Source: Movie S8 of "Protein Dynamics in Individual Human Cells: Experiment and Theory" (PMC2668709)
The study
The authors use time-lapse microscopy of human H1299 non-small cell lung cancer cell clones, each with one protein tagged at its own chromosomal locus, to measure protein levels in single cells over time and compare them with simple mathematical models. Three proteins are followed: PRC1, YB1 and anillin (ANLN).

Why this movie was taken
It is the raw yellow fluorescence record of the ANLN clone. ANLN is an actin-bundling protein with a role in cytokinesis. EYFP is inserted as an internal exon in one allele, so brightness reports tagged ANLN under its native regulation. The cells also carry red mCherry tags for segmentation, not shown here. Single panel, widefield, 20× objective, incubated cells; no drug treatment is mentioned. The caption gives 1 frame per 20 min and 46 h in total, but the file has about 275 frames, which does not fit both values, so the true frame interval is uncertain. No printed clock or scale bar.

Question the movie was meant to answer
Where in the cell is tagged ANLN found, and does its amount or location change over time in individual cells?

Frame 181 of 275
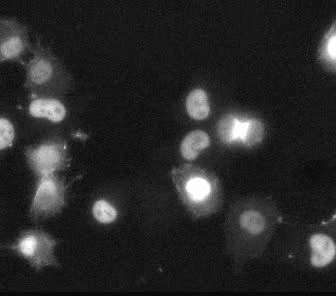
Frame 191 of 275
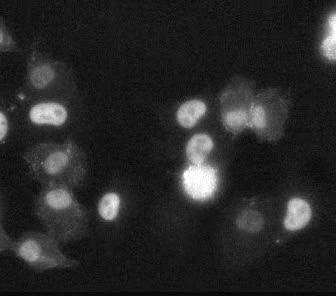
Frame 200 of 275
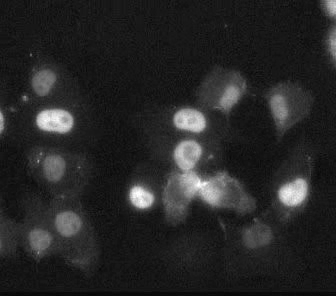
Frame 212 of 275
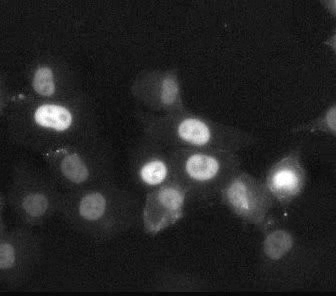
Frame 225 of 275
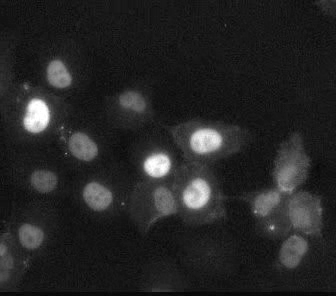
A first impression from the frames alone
Apparently separate sisters merge late into one binucleate cell whose nuclei pair up and stay in contact. The pair re-forms nuclei by about frame 183 and looks like two cells for tens of frames. Their boundary disappears in transmitted light at frames 225-227. The two nuclei then slide together by frame 233 and remain touching, similar in brightness and apparently enlarging, to frame 275. Furrow regression is usually expected soon after division, so a delay of about 50 frames is unusual. An unsevered bridge reopening is the likely inference, but cell fusion is possible. ANLN anchors the ring to the membrane, so the internal EYFP tag could weaken bridge stability. Unlike the ANLN-low binucleate cell, this cell keeps moderate ANLN.

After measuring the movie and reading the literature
Sister cells rejoin long after dividing
In one case, two sister cancer cells that looked separate for about a third of a cell cycle lost the border between them and became one cell with two nuclei side by side, possibly because the thin bridge left from division had never been cut.

When an animal cell divides, the daughters stay joined for a while by a thin bridge with a dense midbody at its centre. Cutting the bridge makes separation permanent. Anillin, the protein tagged here, helps build that bridge.

Limits first. This is one event in one field. The movies contain no membrane, tubulin or cytoplasmic tracer and no untagged cells, so the state of the bridge and any effect of the tag cannot be tested.

What is seen: the mother on the left is round at frame 174, cleaved by 177, with two daughters by 183-186. They stay in contact. A third cell squeezes past at 192-221 and leaves to the left. A bright line separates the sisters in transmitted light up to 225. At 226 its right half is gone and by 229 granules fill its place, while the border with the neighbour persists. The nuclei come from 53 px apart to 26-27 px and stay touching. The one control sister pair followed stayed separate until its own divisions near frame 240.

A clue absent from the first report is a dark dot on the sisters' border, followed in 18 of 18 frames from 208 to 225 and gone at 226. No such lasting dot was seen on the control-sister or the non-sister border. This fits a midbody on an unsevered bridge (about 68%). But the dot has no tagged ANLN above its surroundings at 208-225, so a remnant left after abscission, followed by true fusion, remains possible (about 27%). Equal nuclear brightness after merging (0.999 +/- 0.014) agrees with mixing but does not prove it: the ratio was rising before, and unmerged control sisters also ended at 1.00.

Timing: 49 frames. Captions say 46 h, Text S1 says 92 h at 20 min per frame. A cycle of 158 frames is 26 h at 10 min or 53 h at 20 min, so about 8 h is the better estimate (inference).

The source text, Figures S7 and S8 and Text S1 do not report it. The nearest paper opened, PMC3343085, shows human mammary cells with chromatin bridges becoming binucleate 4.6-12.0 h after anaphase, so a delay of this size is known. What remains new is a single case in this clone with the dot on its border. Sampled frames of two other clones showed none, too sparse to compare rates.

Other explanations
1) Fusion of two fully separated sisters, about 27%. For: long flat border, delay of about 49 frames, dot without yellow signal (could be a remnant). Against: only the sister border opened, not the non-sister one; the dot vanishes as the border opens. Not excluded: needs a membrane or cytoplasmic tracer.
2) Two cells overlapping, about 4%. Against: no border returns in 45 further frames, one outer outline around both nuclei, granules mix. Confocal membrane imaging is not available.
3) Tracking error, a passing cell merges, about 1%. Against: nucleoli and vesicles give identity.
4) Focus loss hiding the border, under 1%. Against: neighbouring borders and nuclear rims are sharp in the same frames.
5) The tag as the cause (of 1 or 2): not testable here; no parental movie, one event.

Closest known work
Nearest: PMC3343085 (passages read). Human mammary cells with chromatin bridges become binucleate 4.6-12.0 h after anaphase by furrow regression, with nuclear strings still seen at 21.3 h. Same: sisters rejoin hours after division. Differs: chromatin bridge shown there, none visible here; different cells. What is left as new: one such case in the ANLN-tagged H1299 clone, with a dark dot lasting on the border until it opens.
PMC11090133 (passages read): hepatocyte organoids become binucleate by late regression, anillin staying on the midbody but leaving the membrane. Differs: in late M phase.
PMC12217976 (passages read): unresolved bridges with BLM loss lead to abandoned cytokinesis and binucleation. Differs: perturbed cells.
PMC5432067 (passages read): states that Reed-Sternberg cells arise by incomplete cytokinesis and re-fusion of tethered sisters; its source PMC3870723 could not be opened.
PMC3909275 (abstract only): anillin and septins in bridge maturation and abscission.

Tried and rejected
Ridge-filter score of the border: 12.4 at 225, 6.7 at 226, but back to 9.2 at 229 and 14.3 at 230 from granules and nuclear rims; it does not confirm the loss, which rests on the images. First nuclear tracker lost the pair after 234 and was replaced. Yellow ratio as proof of mixing: rejected, the control also reaches 1.00. Yellow signal of the dot: tested and negative at 208-225. 'Enlarging' nuclei: only 6-7%. The claim that regression this late is exceptional: rejected after PMC3343085. Rate in the clone: not computed. Late merging in two other clones: none seen, sparse sampling.

